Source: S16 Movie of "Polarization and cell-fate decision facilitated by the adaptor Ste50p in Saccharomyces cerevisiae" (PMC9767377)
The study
The authors expose Saccharomyces cerevisiae to the mating pheromone α-factor without a mating partner, and follow single cells by time-lapse microscopy, asking how the location and amount of Ste50p relate to what each cell does. Pheromone can make yeast arrest in G1 and grow a mating projection (shmoo), but cells in one population respond differently.

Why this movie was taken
It is one of a set, each giving an example of one category of response. The strain is described as ste50Δ bar1Δ, carrying GFP-tagged STE50 on a low-copy centromere plasmid under its natural promoter, with 2 µM α-factor. Left panel: Ste50p-GFP fluorescence (green; location and level of Ste50p). Right panel: the same field in DIC (cell shape). Neighbouring cells are cut off at the left edge; the cell of interest is not labelled, but is presumably the whole one. Frames are stated to be 10 min apart; 49 frames fit the stated 8 h. No clock or scale bar is visible in the frames supplied.

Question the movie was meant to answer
What happens to the shape of this cell, and to the level and distribution of its Ste50p-GFP, over hours in pheromone?

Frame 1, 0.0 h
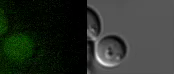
The cell is a haploid MATa budding yeast, the type that responds to α-factor. In other work, pheromone binds the receptor Ste2p and frees Gβγ, which recruits the scaffold Ste5p and, with Cdc42p, activates Ste20p at the membrane. Ste20p switches on the Ste11p–Ste7p–Fus3p/Kss1p kinase cascade. Ste50p binds Ste11p through its SAM domain and helps tether it at the membrane through its RA domain, which contacts Cdc42p and Opy2p. The output is Ste12p-driven transcription, Far1p-dependent G1 arrest, and actin-guided growth toward the pheromone source. Here pheromone has no partner behind it, and without the Bar1p protease the cell cannot degrade it, so stimulation should persist. The plasmid supplies the only Ste50p, so the GFP reports the working pool, although plasmid copy number can vary between cells.

At the start, the whole cell is round and has no visible bud or projection, which fits G1 but does not prove arrest. Ste50p-GFP is weak and spread through the cell body, with no patch at the cortex that would mark a chosen growth site; with a signal this close to noise, a small membrane pool could be missed. The cell therefore looks unpolarised, and whether it will arrest, shmoo or divide is still open.

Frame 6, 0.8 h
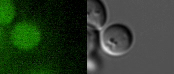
The cell has spent its first 50 minutes in pheromone without budding or polarising, while its Ste50p-GFP signal has nearly doubled. It stays round and widens by only 1–2%, which fits a G1 hold by Far1p, although an unsynchronised cell could also go this long without budding. The granules inside keep changing position, so its interior is still mobile.

Standing above its surroundings, Ste50p-GFP climbs over the first 40 minutes, fastest in the first 20, and then stops rising; the neighbour brightens too. The cells may be making more Ste50p, or losing it more slowly. The surroundings brighten far less than the cell at this stage, so background alone does not explain the rise, but the cells are also shifting position in these frames and a change of focus could contribute. The steep early part is also quick for new synthesis plus GFP maturation.

Ste50p is still spread through the cell, with no visible cortical patch. If Cdc42p has begun to polarise, it has not visibly concentrated Ste50p or bulged the wall; in other work shmoos often take an hour or more to appear.

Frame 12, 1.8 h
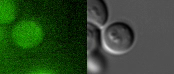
The cell has now gone nearly two hours without budding or polarising. That strengthens the case for a G1 hold, since in other work a well-fed yeast cell divides about every 90 minutes, though a slow or stressed cell could also wait this long. Its outline stays smooth and round while it widens slightly, by about 2% over this hour. Pheromone-arrested cells usually keep making protein and growing, so if this one is arrested, it is growing slowly all round and has not directed growth to one site.

Ste50p-GFP has already reached a plateau: the cell and its surroundings brighten by the same amount, so the cell's own signal does not rise further. Making and losing Ste50p are probably already close to balance. Ste50p still fills the cell body with no lasting cortical patch. A stable Cdc42p site that gathers much Ste50p therefore has probably not formed, although a weak or wandering one could be missed at this noise level and 10-minute spacing.

The granules change position in every frame, so the cytoplasm or vacuole remains fluid and the cell looks alive.

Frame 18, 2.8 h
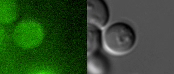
The cell is still neither dividing nor polarising after nearly three hours, long enough for about two ordinary yeast cycles, but it is slowly growing. A sustained G1 hold is now the likelier reading, although without a nuclear or cell-cycle marker a slow or stressed cell cannot be excluded. The wall stays smooth and round while the cell widens evenly, to about 3–5% more than at the start. New wall is therefore being spread around the surface instead of focused into a projection; in other work, G1-arrested yeast that do not shmoo also grow isotropically (PMC4831791).

Ste50p-GFP stays level and mostly diffuse, so synthesis and loss of Ste50p are probably close to balance. At 2.2 h a small brighter spot appears toward the side facing away from the neighbours; a fainter trace remains ten minutes later, then it fades and no bulge follows. It could be a brief Cdc42p-linked cluster, a fluorescent granule or noise; it is not a stable growth site.

Granules and a rounded internal compartment, perhaps the vacuole, keep rearranging, so the cell's inactivity in shape does not look like death.

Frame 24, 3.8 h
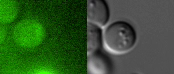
The cell may be starting to break symmetry, still without budding or growing a projection. Ste50p-GFP stays largely diffuse until about 3.5 h, then becomes brighter on the side facing away from the neighbours at 3.7 h. It remains enriched there at 3.8 h, more as a short band than a spot. The 2.2 h spot, on the same general side, faded within about twenty minutes; this enrichment has so far lasted two frames, so it is a candidate, still unproven, for a Cdc42p-marked site where Ste50p could help hold Ste11p near Ste20p.

At 3.7 h the signal lies well inside the edge, however, so it may be a patch on a tilted part of the membrane or simply cytoplasm crowded to one side by a vacuole. By 3.8 h the granules also lie mostly in that half of the cell, which keeps the second reading open. The wall there is still smoothly round and the cell keeps widening slowly all round, so any polarity has not become visible local growth. Overall Ste50p changes little, which suggests redistribution more than a burst of synthesis.

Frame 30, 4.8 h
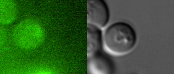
The cell keeps a weak Ste50p bias on the side facing away from its neighbours without turning it into growth there. Ste50p-GFP fluctuates in shape, as a thin band at 4.2 h, blurred at 4.7 h and a broader patch at 4.8 h, but it returns to the same region each time and does not settle elsewhere. Persistence for about an hour makes random noise a poor explanation.

A weak Cdc42p site could recur there, but the brightest part usually lies well inside the wall, more than a third of the way toward the cell centre, which is deeper than expected for a patch on the membrane unless it sits on the cell's upper or lower surface. Cytoplasm displaced by a vacuole fits at least as well. The granules move toward the cell centre around 4.0–4.2 h and back outward while the bias stays on its side; this weakens the second reading only slightly, since granules need not mark where the cytoplasm lies.

The wall remains smoothly round, with no bud or projection, while the cell still widens slowly and evenly. Total Ste50p changes little, so the cell probably still has its working pool while remaining undivided.

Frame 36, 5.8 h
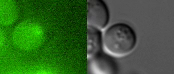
The cell keeps and strengthens its Ste50p bias on the side facing away from its neighbours, while its slow growth comes to a stop. By 5.8 h the Ste50p-rich side stands roughly 30% above the opposite side, measured against the cell's mean signal. The enrichment is a patch at 5.0 h, softer at 5.2–5.3 h, a small spot at 5.5 h, broader at 5.7 h and compact at 5.8 h, always in the same region, so it is not random noise.

The brightest point stays well inside the wall, which favours crowded cytoplasm over a cortical Cdc42p site, though a patch on the upper or lower membrane is possible. The cell's contents point the same way: at 5.5–5.7 h the granules crowd into that half, leaving a smooth region that could be a large vacuole. Ste50p-GFP is only slightly weaker over that region, as it could be if cytoplasm above and below it adds out-of-focus light.

The wall stays round and unbudded. The even widening of earlier hours levels off around 5.3 h, and in other work prolonged arrest likewise slows growth (PMC10130656). Overall Ste50p changes little, so the halt does not accompany loss of the adaptor. The moving granules suggest the cell remains alive.

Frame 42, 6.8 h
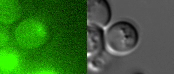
The cell enters its seventh hour in pheromone still round and unbudded, no longer widening, with Ste50p biased to the same side. The bias is diffuse at 6.2 h and more compact at 6.3, 6.5 and 6.8 h. A sharper internal boundary, clearest at 6.5 and 6.8 h, now separates a smooth region facing the neighbours, probably a large vacuole, from granular contents on the Ste50p-rich side. This strengthens the crowded-cytoplasm reading. The compact spot could still be a weak polarity site, but it lies well inside the edge and the wall beside it does not bulge. The cell's overall Ste50p-GFP shows no sustained change against its surroundings, so Ste50p is being held at a steady level while its distribution becomes more uneven.

Between 6.0 and 6.2 h, the smooth lower neighbour gives way to a smaller, granular, intensely fluorescent body that afterwards hardly changes inside. Sudden death and collapse is likely. Dead yeast can be autofluorescent, so the brightness need not be Ste50p; a different cell moving in is also possible.

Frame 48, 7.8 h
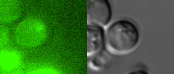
The cell nears the end of its eighth hour in pheromone alive but still round and unbudded, with no projection, so prolonged arrest without effective polarised growth remains the best reading. G1 itself is still inferred.

Ste50p-GFP stays biased to the same side and more strongly than before, by about 40% of the cell's mean signal between the two sides. Its shape shifts: broad at 7.0–7.3 h, spread thinly at 7.5 h and compact again at 7.8 h. Ste50p-GFP is now also weaker on the side facing the neighbours than it was early on, so with overall Ste50p nearly unchanged the cell is redistributing its pool. This favours cytoplasm, perhaps with the nucleus, pushed aside by a probable large vacuole. The granules lie mostly on the Ste50p-rich side, though their moves from frame to frame do not track its changing shape. A weak Cdc42p site remains possible, but it has not organised visible wall growth.

The granules keep shifting in this cell, whereas the shrunken lower neighbour stays bright with little internal movement, strengthening the case that it died. Another intensely fluorescent cell, coming further into view below, could be autofluorescent or carry more Ste50p-GFP.

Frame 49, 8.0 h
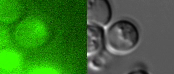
The cell finishes eight hours in pheromone round, unbudded and without a projection, while its interior rearranges once more. Within ten minutes the boundary between a smooth compartment facing the neighbours, probably a large vacuole, and granular contents on the far side sharpens again. Ste50p-GFP broadens from a compact spot into a patch over that granular side. This agrees with the reading that the bias largely reflects cytoplasm, perhaps with the nucleus, pushed aside by the vacuole, although one frame adds little weight. Signal over the smooth region is weaker but not absent, as expected if cytoplasm above and below it adds out-of-focus light.

A weak Cdc42p-linked site could still hide within the patch, but the wall beside it has not bulged. Over the whole movie, the cell raises its Ste50p-GFP signal in the first 40 minutes, then keeps it steady, and widens evenly by about 5–10% before stopping. Growth without direction is also how G1-arrested yeast that do not shmoo behave in other work (PMC4831791). Having Ste50p was therefore not enough to produce a shmoo here; whether pheromone signalling was weak or polarity failed downstream cannot be told without a pathway reporter.

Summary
In other work, α-factor acts through Ste2p and Gβγ to activate Ste20p, and Ste50p helps hold Ste11p at the membrane so the kinase cascade can drive Ste12p transcription, Far1p-dependent G1 arrest and Cdc42p-guided growth. Without Bar1p, this cell cannot destroy the pheromone.

The cell starts round and unbudded with weak, diffuse Ste50p-GFP. Above its surroundings, its signal nearly doubles in the first 40 minutes and then stays level. The cell widens slowly and evenly by about 5–10%, roughly a sixth to a third in volume, and stops around 5.3 h. From about 3.7 h, Ste50p-GFP is biased toward the side away from the neighbours; its shape shifts but the bias strengthens, reaching about 40% of the mean signal between the two sides. The brightest part usually lies well inside the wall. By 6.5–8.0 h, a smooth compartment, probably a large vacuole, faces the neighbours while granular contents occupy the Ste50p-rich side, so displaced cytoplasm is the likelier cause. The cell neither buds nor shmoos. Its granules keep moving, so it is probably alive. Prolonged G1 arrest is likely but inferred.

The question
The cell stays round for eight hours, without bud or projection. The movie answers this clearly, as the 0.0, 1.8, 4.8, 6.8 and 8.0 h frames show. It answers the level of Ste50p-GFP mostly: after the early rise, the later brightening is shared by the surroundings and the cell's own signal is flat. How much of the early rise is new Ste50p is uncertain, because the cells shift and focus may change then. Distribution is also partly answered: Ste50p is diffuse at 0.0 and 1.8 h and increasingly biased to one side at 4.8, 6.8 and 8.0 h, without a stable cortical patch. The movie cannot exclude a weak polarity site alongside displaced cytoplasm, nor show whether the pheromone pathway was active.

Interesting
First, the Ste50p bias grows as a smooth compartment becomes clear on the opposite side (6.8, 8.0 h), and signal falls slightly on that side. In another movie of the set, cells that form no shmoo visibly exclude Ste50p-GFP from a smooth round compartment. The vacuole may be shaping apparent polarity. I am moderately confident, because granule movements do not track the bias from frame to frame; a vacuole dye, an inert cytosolic fluorescent protein and a Cdc42p-GTP reporter, imaged in z-stacks, would separate the explanations.

Second, the cell grows slowly without direction and then stops. G1-arrested yeast that do not shmoo grow isotropically in other work (PMC4831791), and growth slows in prolonged pheromone arrest (PMC10130656), so an arrest without polarity fits; stress or quiescence is also possible. The even growth is fairly clear, its exact size less so because the outline depends on focus. A pathway reporter such as FUS1 promoter–mCherry, a Whi5p marker, and pheromone washout would test signalling, G1 and recovery.

Third, the lower neighbour gives way between 6.0 and 6.2 h to a shrunken, intensely fluorescent body that then stays almost still inside. Sudden death with autofluorescence is likely, but cell replacement is possible. Propidium iodide, an untagged control strain and faster imaging would distinguish these.

